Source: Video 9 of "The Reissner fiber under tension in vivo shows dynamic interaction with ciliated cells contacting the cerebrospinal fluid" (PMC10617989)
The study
The authors image the Reissner fiber, a thin acellular thread of SCO-spondin lying in the fluid-filled central canal of the spinal cord, in living zebrafish larvae. They cut it with a pulsed laser to study its mechanical properties and its relation to ciliated cells that contact the cerebrospinal fluid.

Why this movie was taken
It is one of three examples (Videos 7-9) of focal cutting of the fiber with a UV pulsed laser, triggered during the recording. The larva is 3 days old, paralysed, and carries sspo-GFP (the fiber), plus pkd2l1:tagRFP and pkd2l1:GCaMP5G (CSF-contacting neurons; GCaMP reports calcium). Single panel, spinning disk, side view: rostral left, dorsal top. The greyscale appears inverted (dark = signal). The channel shown is not stated. Scale bar 5 µm. The caption gives 40 Hz acquisition for 25 s, but the printed clock runs from 00:00:00 to 00:00:35 (probably h:min:s), so exact timing is unsure. Which of the three examples this is, is also not stated.

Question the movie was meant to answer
What, if anything, happens to the fiber on each side of the cut, and how does its position and shape change over time?

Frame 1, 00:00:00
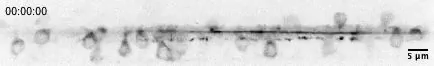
The Reissner fiber is intact and drawn out straight along the central canal, the state expected of a thread held under axial tension, although straightness alone does not prove tension. From other work, SCO-spondin secreted by the subcommissural organ and floor plate assembles into this fiber, which extends caudally through the cerebrospinal fluid and is needed for a straight body axis. CSF-contacting neurons line the canal, each sending an apical extension with microvilli and a cilium into the fluid. They respond to spinal bending through the Pkd2l1 channel, and that response depends on the fiber.

Here the fiber runs unbroken through the close-up, with uneven signal along it, and fades rostrally, probably as it leaves the focal plane. Round to pear-shaped CSF-contacting neurons lie mostly ventral to it, a few dorsal, some tapering toward the canal. Several have pale centres, as expected if GCaMP is kept out of the nucleus, so this is probably the green channel. Puncta just ventral to the fiber may be SCO-spondin at the floor plate or neuronal apical endings.

The cut will test the fiber's mechanics: stored tension should make the ends recoil, while a slack thread should stay put. Paralysis removes muscle-driven bending, and no cut is visible yet.

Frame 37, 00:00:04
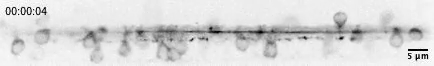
The Reissner fiber is still one continuous, nearly straight thread, so there is no sign yet of a cut or of stored tension being released. Its denser spots keep roughly the same positions along the canal, with no gap, retracting end or lasting axial slide. Any sideways movement is slight and reverses, as small fluctuations of a thread suspended in fluid could do.

The fiber looks fainter in its caudal stretch, mostly within the first second or two, while a dorsal CSF-contacting neuron and several ventral ones become sharper. That combination suggests a small shift of the fiber or tissue relative to the focal plane, rather than loss of SCO-spondin or a calcium response. The dorsal neuron's apical pole can now be seen tapering toward the fiber, but contact is not resolved. The ventral puncta stay fixed, which fits material anchored at the canal floor, though it does not identify them. This interval is therefore the baseline for judging the cut.

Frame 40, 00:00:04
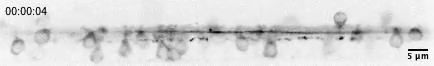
The Reissner fiber is still uncut and under no visible new strain: it remains continuous and nearly straight, with its dense segments holding their axial positions. The CSF-contacting neurons show no clear change in signal either, so the baseline persists.

The one thing moving is a small dense body on the dorsal side of the fiber, beside its most intense segment. It approaches the fiber until the two signals merge, shifting slightly rostrally, then moves partly away again, an excursion of roughly half a micron. The fiber beside it barely moves, so this is local motion rather than a shift of the whole tissue. Because the body stays at the same site instead of drifting off, it is probably loosely tethered, perhaps as an SCO-spondin aggregate on the fiber or material caught on a cilium. Thermal motion, local fluid flow or ciliary beating could all drive it; no cilium is resolved to decide between them.

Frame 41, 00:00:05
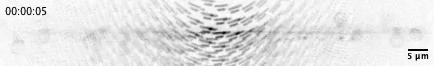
The UV laser is now firing on the Reissner fiber, so this is the perturbation itself, but whether the thread has been severed cannot be read yet. The arcs of short dashes are probably laser-evoked light passing through the spinning-disk pinholes, not fiber fragments or cilia. They centre near the dense segment followed earlier, and so mark the likely target only roughly.

Focused UV pulses generally break material through a tiny plasma and a brief cavitation bubble, far faster than one camera frame. If the fiber stores tension, its release should begin almost at once, possibly hidden beneath this flash.

Outside the flash, the fiber is still faintly traceable, best on the caudal side, at its former height and without an obvious bend. The outlying CSF-contacting neurons also keep their positions, so no gross tissue displacement is evident. Their paler signal accompanies the flash across the whole field and should not be taken as a fall in calcium.

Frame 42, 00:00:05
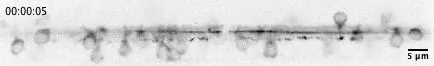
The Reissner fiber now appears to be severed: just caudal to its dense segment, the SCO-spondin thread is interrupted by a gap of roughly 1.5-2 µm. The pulses probably destroyed material here, but bleaching could also widen the apparent gap or even mimic it, so independent movement of the two ends will be the better proof of a complete cut.

Any recoil so far has been small. Both stumps remain straight and in line, neither coils nor sags, and the dense dorsal body is still beside the rostral stump. Ablation alone could account for a gap this size. If tension was stored, it has either not yet been fully released, or drag and attachments along the canal are slowing its release; a slack fiber would also look like this.

The CSF-contacting neurons keep their positions and their signal is back, confirming that their paleness came from the flash. The damage therefore looks local, with no obvious tissue displacement.

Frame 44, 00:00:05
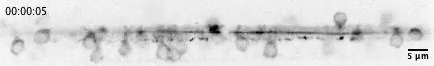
A structure just dorsal to the rostral stump is responding sharply to the cut. Signal fills a compact patch about 2 µm across, first weakly and then intensely, merging with the small dense body and the stump tip. It brightens in place instead of being carried in along the fiber, so this is probably calcium reported by GCaMP in the apical ending of a CSF-contacting neuron. Laser damage to its membrane would let calcium flood in; a mechanical response to the loosened fiber is also possible. SCO-spondin gathering at a recoiling end is less likely, because the stump has not shortened enough to supply so much material.

The rostral tip has withdrawn by at most a few tenths of a micron, close to the limit of what can be measured, and the caudal end has barely moved. Both remain straight, so large, fast recoil is still not evident. Other CSF-contacting neurons show no comparable rise, so the response is local so far.

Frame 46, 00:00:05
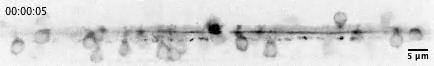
A second CSF-contacting neuron, the ventral one just caudal to the gap, is now responding. Its apical region and the cytoplasmic rim of its soma brighten step by step while its centre stays pale, as expected for calcium rising around GCaMP that is kept out of the nucleus. Signal also strengthens where it meets the fiber and in a small spot just dorsal to it, possibly its apical ending or a neighbour's.

The patch at the rostral stump keeps intensifying, and a faint rounded glow appears ventral to it, perhaps an out-of-focus soma. This strengthens the calcium reading over gathered SCO-spondin. Laser injury or the cavitation shock could open membranes this close to the cut, but Pkd2l1 activation by a disturbed fiber is also possible. More distant neurons show no comparable rise.

The fiber itself is mechanically quiet: both tips hold position and the gap stays near 1.8 µm, so the calcium response is growing without further visible recoil.

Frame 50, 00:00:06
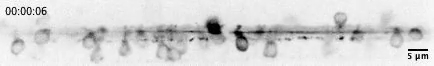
The ventral CSF-contacting neuron just caudal to the cut is now strongly activated or injured, with calcium probably rising throughout its cytoplasm. Its apical neck, where it meets the fiber, intensifies abruptly. The soma rim darkens over the same period but keeps building afterwards, while the centre changes less. Calcium entering apically and spreading into the soma would fit, although closely spaced entry along the whole membrane is not excluded. The small spot dorsal to the fiber strengthens too and becomes linked to this apical signal by a thin bridge. It is therefore probably part of the same cell's apical ending, reaching past the fiber, rather than a neighbour's.

The patch at the rostral stump stays intense and near saturation, so further rise there is hard to judge. The next ventral neuron caudally remains near baseline, so the response is still confined to the cut site.

Both fiber ends stay straight and essentially stationary, so calcium is rising without visible ongoing recoil. That sustained rise cannot separate membrane damage from Pkd2l1-dependent signalling.

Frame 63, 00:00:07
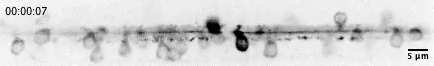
The ventral CSF-contacting neuron beside the caudal stump is still loading with calcium, which now probably reaches its whole cytoplasm. Its apical neck was already intense, and the strong signal widens from there into the apical soma, then thickens the rim down to the basal pole. The rise is steep at first and slows later, partly because the signal is nearing saturation. This order favours apical entry followed by spread toward the base, though release from internal stores could add to it. The centre darkens patchily but remains paler, so the nucleus probably still excludes GCaMP.

There is no sign of recovery, as expected if a damaged membrane keeps leaking, but prolonged channel opening is not excluded. The rounded glow ventral to the rostral patch fades slightly, while the patch stays saturated. The next caudal neuron remains near baseline.

Both fiber stumps stay straight and the gap has not widened, so any recoil remains small and this calcium rise does not depend on continued visible fiber retraction.

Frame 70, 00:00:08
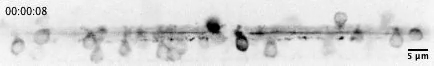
Both halves of the Reissner fiber now break free at the same moment, about 3.5 s after the flash. For most of the interval the caudal end stayed against the apical neck of the bright ventral CSF-contacting neuron, the rostral stump stayed beneath the bright patch, and neither half slid measurably. Then the caudal tip jumps roughly 4 µm tailward, leaving about 1.5 µm of empty canal beyond the neck. The pointed extension on the neck's rostral side vanishes with it, so it was probably the fiber's tip. The stump edge beneath the rostral patch vanishes too, as the rostral half starts toward the head, though its first step is hidden by the patch.

Release of both ends together favours one shared link across the gap, perhaps a few uncut, bleached strands, snapping under residual tension. Adhesion of the caudal tip to the neuron could have helped to hold it, but does not by itself explain the rostral release. A second laser pulse falling between displayed frames is not excluded.

The neuron's signal was already falling in the last half second before the release: its rim thins and its centre pales. Calcium is probably being cleared or buffered, although GCaMP leaking through a damaged membrane would look similar. Distant neurons stay near baseline.

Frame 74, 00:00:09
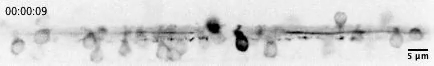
The Reissner fiber is now recoiling in both directions, the clearest evidence so far that it was severed and had stored axial tension. The caudal end slides about 9 µm tailward, fastest in its first step and then about half as fast. The rostral end, now clear of the bright patch, draws back about 3 µm toward the head. Dense material near the caudal tip travels with it, so this is sliding rather than bleaching or dissolution. The retracting part bends gently, as expected when a thread loses tension against fluid drag and local attachments.

The ventral puncta stay put, so they are anchored to the canal floor rather than to the fiber. A diffuse spot left behind by the tip may be a neuron's apical ending.

The bright ventral neuron's calcium signal turns from falling to climbing just as the fiber lets go, so its earlier fall was not lasting recovery. Lost contact or the jolt of release could contribute, but so could renewed leakage. Its caudal neighbour stays near baseline although the tip slides past, so fiber movement does not excite it at once.

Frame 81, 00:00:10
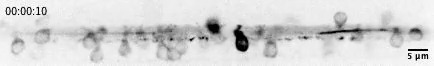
Both halves of the Reissner fiber are still recoiling, and the rostral half has caught up: its tip withdraws about 10 µm toward the head, against about 8 µm tailward for the caudal tip, so the gap nearly doubles from roughly 22 to 40 µm. The rostral retraction is fastest at the start, with almost 4 µm in its first step, and then slows, as expected when a stretched thread relaxes against fluid drag. The caudal end nearly pauses, speeds up, then slows slightly, which suggests attachments catching and letting go. Its remaining length tilts gently but does not coil. The rostral half also fades, as if it were tilting out of focus, but its tip can still be placed.

Where the fiber has left, the lumen keeps a diffuse signal, possibly unassembled SCO-spondin, and the ventral puncta stay in place.

The two bright sites at the cut remain intense without clear recovery. The caudal neighbour of the bright neuron is just beginning to strengthen above its level before the cut, by a few percent, too little to interpret yet. The dorsal neuron now near the tip stays flat, so losing or sliding past the fiber triggers no prompt, strong calcium rise in either cell.

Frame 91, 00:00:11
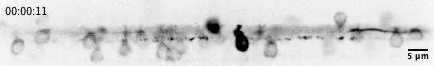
The caudal half of the Reissner fiber is still recoiling tailward, but jerkily: its tip slides about 8 µm more, fast at first, slowing beneath the dorsal CSF-contacting neuron, then speeding up once past it. While slowed, the tip stays level near that neuron's apical pole and the fiber just behind it dips, straightening partly as the tip moves on. This suggests a brief catch on the neuron's apical ending or nearby material, though contact is not resolved. The waviness that remains probably means little tension is left near the free end, with local drag or attachments shaping the thread.

The rostral half is faint but its tip still creeps about 2-3 µm toward the head, far less than the caudal end, so its recoil is decaying smoothly while the caudal half keeps going. The gap reaches about 50 µm. Diffuse spots remain along the canal there, some above ventral neurons, probably apical endings.

The dorsal neuron shows no calcium rise even as the tip passes and leaves it. The bright neuron's caudal neighbour, by contrast, keeps strengthening slowly at its apical pole and rim, to about 15% above its level before the cut. The two cells at the cut stay near saturation.

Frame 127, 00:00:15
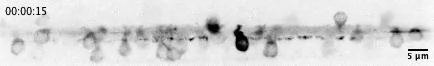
The caudal half of the Reissner fiber keeps recoiling but more slowly: its tip slides about 10 µm further tailward, nearly steadily and then at roughly half that pace late on, reaching about 40 µm from the cut. Falling tension or rising drag and attachment could each explain the slowing. Early on, the tip kicks dorsally beside a diffuse patch in the canal, then straightens as it moves clear. The patch stays behind, so it is probably a neuron's apical ending, perhaps one that briefly snagged the fiber. A faint speck trails the tip by about 3-5 µm and moves with it, probably a fragment or loose strand drawn along. The rostral tip creeps another 3-4 µm toward the head, slowing.

The caudal tip thins as it nears two ventral CSF-contacting neurons, whose intense apical signal cannot yet be separated from the fiber crossing them.

The bright neuron's caudal neighbour now shows a clear but modest rise, about 25-30% above its level before the cut in apical pole and rim alike. It is far slower than in the cells at the cut and also unlike their decline here, so stray glow from them is unlikely. Delayed calcium entry after fiber loss, or signals or contents spreading from the injured cell, could produce it. The dorsal neuron stays flat. The rostral patch shrinks slowly and the bright ventral neuron's centre pales slightly, suggesting slow calcium clearance or loss of GCaMP.

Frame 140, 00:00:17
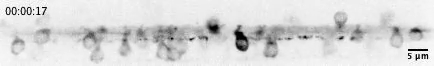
The two cells at the cut are now both losing GCaMP signal, the clearest sign so far of calcium recovery. In the ventral neuron the centre pales steadily, then the basal cytoplasm and the thin apical extension weaken, while the apical soma stays near saturation. The rostral patch also shrinks and softens. The caudal neighbour holds its modest rise and more distant neurons do not fade comparably, so general bleaching is unlikely. Calcium extrusion after the membrane reseals would fit, but loss of GCaMP through a lasting leak would look similar.

The caudal fiber speeds up again: its tip probably slides about 6 µm, past the first of the two far caudal ventral neurons and up to the second, more than twice as fast as just before. That renewed pace suggests that something had been holding it back, so its earlier slowing was not simply tension running out. The dense line linking the two neurons' apical poles disappears, leaving only a weak spot on the first cell, so much of the intense signal there was fiber. That neuron shows no clear calcium rise as the fiber leaves. The second cell's apical cap persists and could be fiber, apical ending or both.

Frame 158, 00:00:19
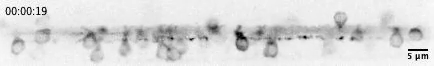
The caudal half of the Reissner fiber slides out of view near clock 18 s, putting its total retraction at roughly 50 µm or more. The thin strand running tailward from the last ventral CSF-contacting neuron leaves early in this interval, and that cell's intense apical cap weakens to a broader, softer one. The cap was therefore partly fiber, and what remains is probably the neuron's own apical cytoplasm. This cell shows no calcium rise as the fiber leaves. Rostrally, faint linear signal ends about 23 µm from the cut and hardly moves, so that half has probably come nearly to rest, although a neuron's apical ending at the same place makes the tip uncertain.

The two cells at the cut keep dimming. The rostral patch falls well below saturation. In the ventral neuron the rim thins and the centre pales first, and only late does the apical soma break into patches. This basal-to-apical order fits calcium being cleared while apical entry lingers, though the apical pole began more saturated, which would delay any visible fall. GCaMP leakage remains possible. The caudal neighbour eases only slightly from its raised level, and ventral puncta away from the cut hold their signal, arguing against general bleaching.

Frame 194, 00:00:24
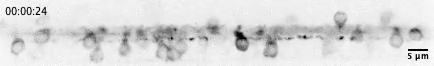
The ventral CSF-contacting neuron at the cut is still alive enough to produce fresh calcium transients. Its apical soma is patchy and dim at first, and a small, brief rise near clock 20 s soon fades. The signal then jumps within about a second of the printed clock, with the apical pole nearing saturation again while the rim and centre darken with it. The fall is slower, over roughly 2 s and broken by a weaker renewal, and by the end the apical soma is patchy once more. This rebound means the earlier dimming was mostly falling calcium, not GCaMP lost through a leak.

The fiber's visible ends had already withdrawn far from this cell, so local fiber contact or sliding is unlikely to have triggered the rise. Spontaneous firing, Pkd2l1 opening, which in intact larvae occurs spontaneously and can trigger action potentials (PMC6143598), or reopening of an injured membrane remain possible.

The rostral patch keeps fading without a matching rise, so the two sites act independently. The caudal neighbour holds its modestly raised level without any transient of its own, more distant neurons and ventral puncta hold roughly steady, and no fiber end returns to the gap, so there is no sign of rejoining.

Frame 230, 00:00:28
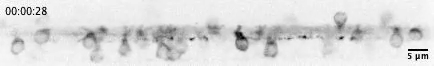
The ventral CSF-contacting neuron at the cut fires another strong calcium transient, so the earlier rebound was not a one-off. Its apical soma is still dimming at first, then refills to near saturation within about a second of the printed clock. The rim darkens with it, and the signal stays high for roughly 2 s, apparently renewed once along the way. By the end it is falling: the apical soma is patchy again and the rim is paler than at the start. Repeated calcium entry on top of slow clearance would fit, and shows that the cell still handles calcium dynamically. Resumed spontaneous firing, Pkd2l1 openings or an injured membrane that intermittently leaks remain possible causes.

No fiber end is visible near this cell, so the transients do not need local fiber contact or sliding. The rostral patch only fades further, with no matching rise. The caudal neighbour declines slowly and smoothly from its raised level, unlike the repeated transients beside it, and more distant neurons stay near baseline. The gap remains open with no sign of fiber regrowth or rejoining, and the thin dorsal extension persists, which supports its being part of the neuron.

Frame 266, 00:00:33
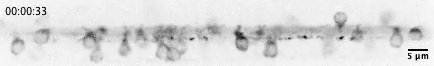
The ventral CSF-contacting neuron at the cut is still cycling calcium, with a further, smaller rise. Its signal first falls over about 1.5 s of the printed clock: the apical soma becomes patchy, and the rim and centre pale, completing the decline of the preceding transient. The apical soma then refills within about a second, near clock 31, more weakly than before, and the rim and centre darken modestly before it starts to decline. The thin dorsal extension dims and recovers in step, further support that it belongs to this cell.

Fast entry and slower clearance recurring in one cell suggest intermittent channel opening or spontaneous firing, though an injured membrane that leaks episodically is not excluded. The weaker peak could reflect less entry or gradual GCaMP loss.

The caudal neighbour keeps drifting back toward its level before the cut without a transient, and distant neurons stay near baseline, so this repeated activity is cell-specific. No fiber end re-enters the gap, as expected if the retraction does not reverse on this timescale.

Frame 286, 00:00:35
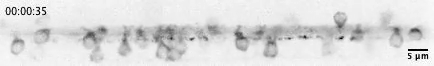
The ventral CSF-contacting neuron at the cut is clearing calcium again, with no new transient before the movie ends. Its apical soma stays dense for the first half second or so, then fades over about 1.5 s of the printed clock to a mottled grey. The rim, centre and dorsal extension pale with it, and the last apical spot to weaken lies at the junction with the soma. Its caudal neighbour and the ventral puncta hold their signal, so bleaching is unlikely. Calcium extrusion and buffering after entry slows would explain this gradual fall, although some GCaMP loss could add to it.

The canal at the cut still holds only diffuse signal, and neither fiber end returns. The separation therefore persists some 30 s after the cut, as expected once axial tension has been released. The recording is too short to test whether new SCO-spondin could later rebuild the thread.

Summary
The Reissner fiber is an SCO-spondin thread suspended in the central canal among CSF-contacting neurons. It ran straight and unbroken until the laser fired near clock 5 s, then showed a gap of about 2 µm. Both ends stayed almost still for about 3.5 s and then let go at the same moment, probably because a few uncut, bleached strands across the gap gave way. Both halves retracted, reaching a gap near 22 µm at 9 s, 40 µm at 10 s and 50 µm at 11 s. The rostral half slowed smoothly and almost stopped about 23 µm from the cut. The caudal half slid on unevenly, slowing and speeding up, and left view near 18 s after 50 µm or more.

Two sites beside the cut brightened within a second, probably GCaMP reporting calcium: a compact patch at the rostral stump and a ventral neuron caudal to the gap. The patch faded. The neuron dipped before the release, climbed again from that moment, dimmed, then produced further transients between about 19 and 32 s. Its caudal neighbour rose slowly by about 25-30% after the release, peaked near 15 s and largely recovered. More distant neurons stayed near baseline, and puncta on the canal floor stayed in place. Neither fiber end returned by 35 s.

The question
Both sides retract away from the cut, so the fiber was under axial tension. The movie answers this clearly for direction and for the lasting separation (compare clock 0, 5, 9, 17 and 35 s). The delay is not typical: in Video 8 the ends are about 14 µm apart in the first frame after the flash, and in Video 7, once the fiber parts, both halves clear a similar field in about half a second of clock. Here the freed caudal half bends gently and its tip kicks dorsally once, but it neither coils nor sags. The answer is only partial for magnitude: the rostral tip is faint, the caudal one exits, and speeds depend on an uncertain clock. Neuronal somata measure about 3.3 µm wide against the printed bar, but 4-5 µm in Video 5, so distances may be underestimated by roughly a third.

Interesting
1. The two fiber ends hold still after the flash and then release together. One weakened bridge of fiber snapping late explains this more simply than two separate adhesions failing at once, while the later slowing and speeding of the caudal tip near neurons fits transient attachments. Confidence is moderate, because the bridge is unseen and a second pulse between displayed frames is not excluded. Test: record the laser trigger with every camera frame, grade the pulse energy, and compare recoil after ablating these neurons.

2. The ventral neuron at the cut keeps producing calcium transients after the fiber has gone. Its channels may open without local fiber contact, or its injured membrane may leak episodically. Neurons by the cut in Video 8 show no such rise, so cutting alone does not cause it, and laser injury is likely to contribute. Test: cut in pkd2l1 mutants, aim the laser beside the fiber as a control, and add a membrane-integrity dye.

3. Neurons passed by the sliding fiber respond unequally: the cut cell's neighbour rises slowly, while the dorsal and far caudal ones show no clear change. In Video 7, where the fiber snaps away much faster, several ventral neurons brighten within a fraction of a second and then fade. Speed of release may therefore matter more than loss of contact. Confidence is low to moderate, from single recordings. Test: measure calcium against local retraction speed in many larvae, with the fiber and GCaMP in separate channels.

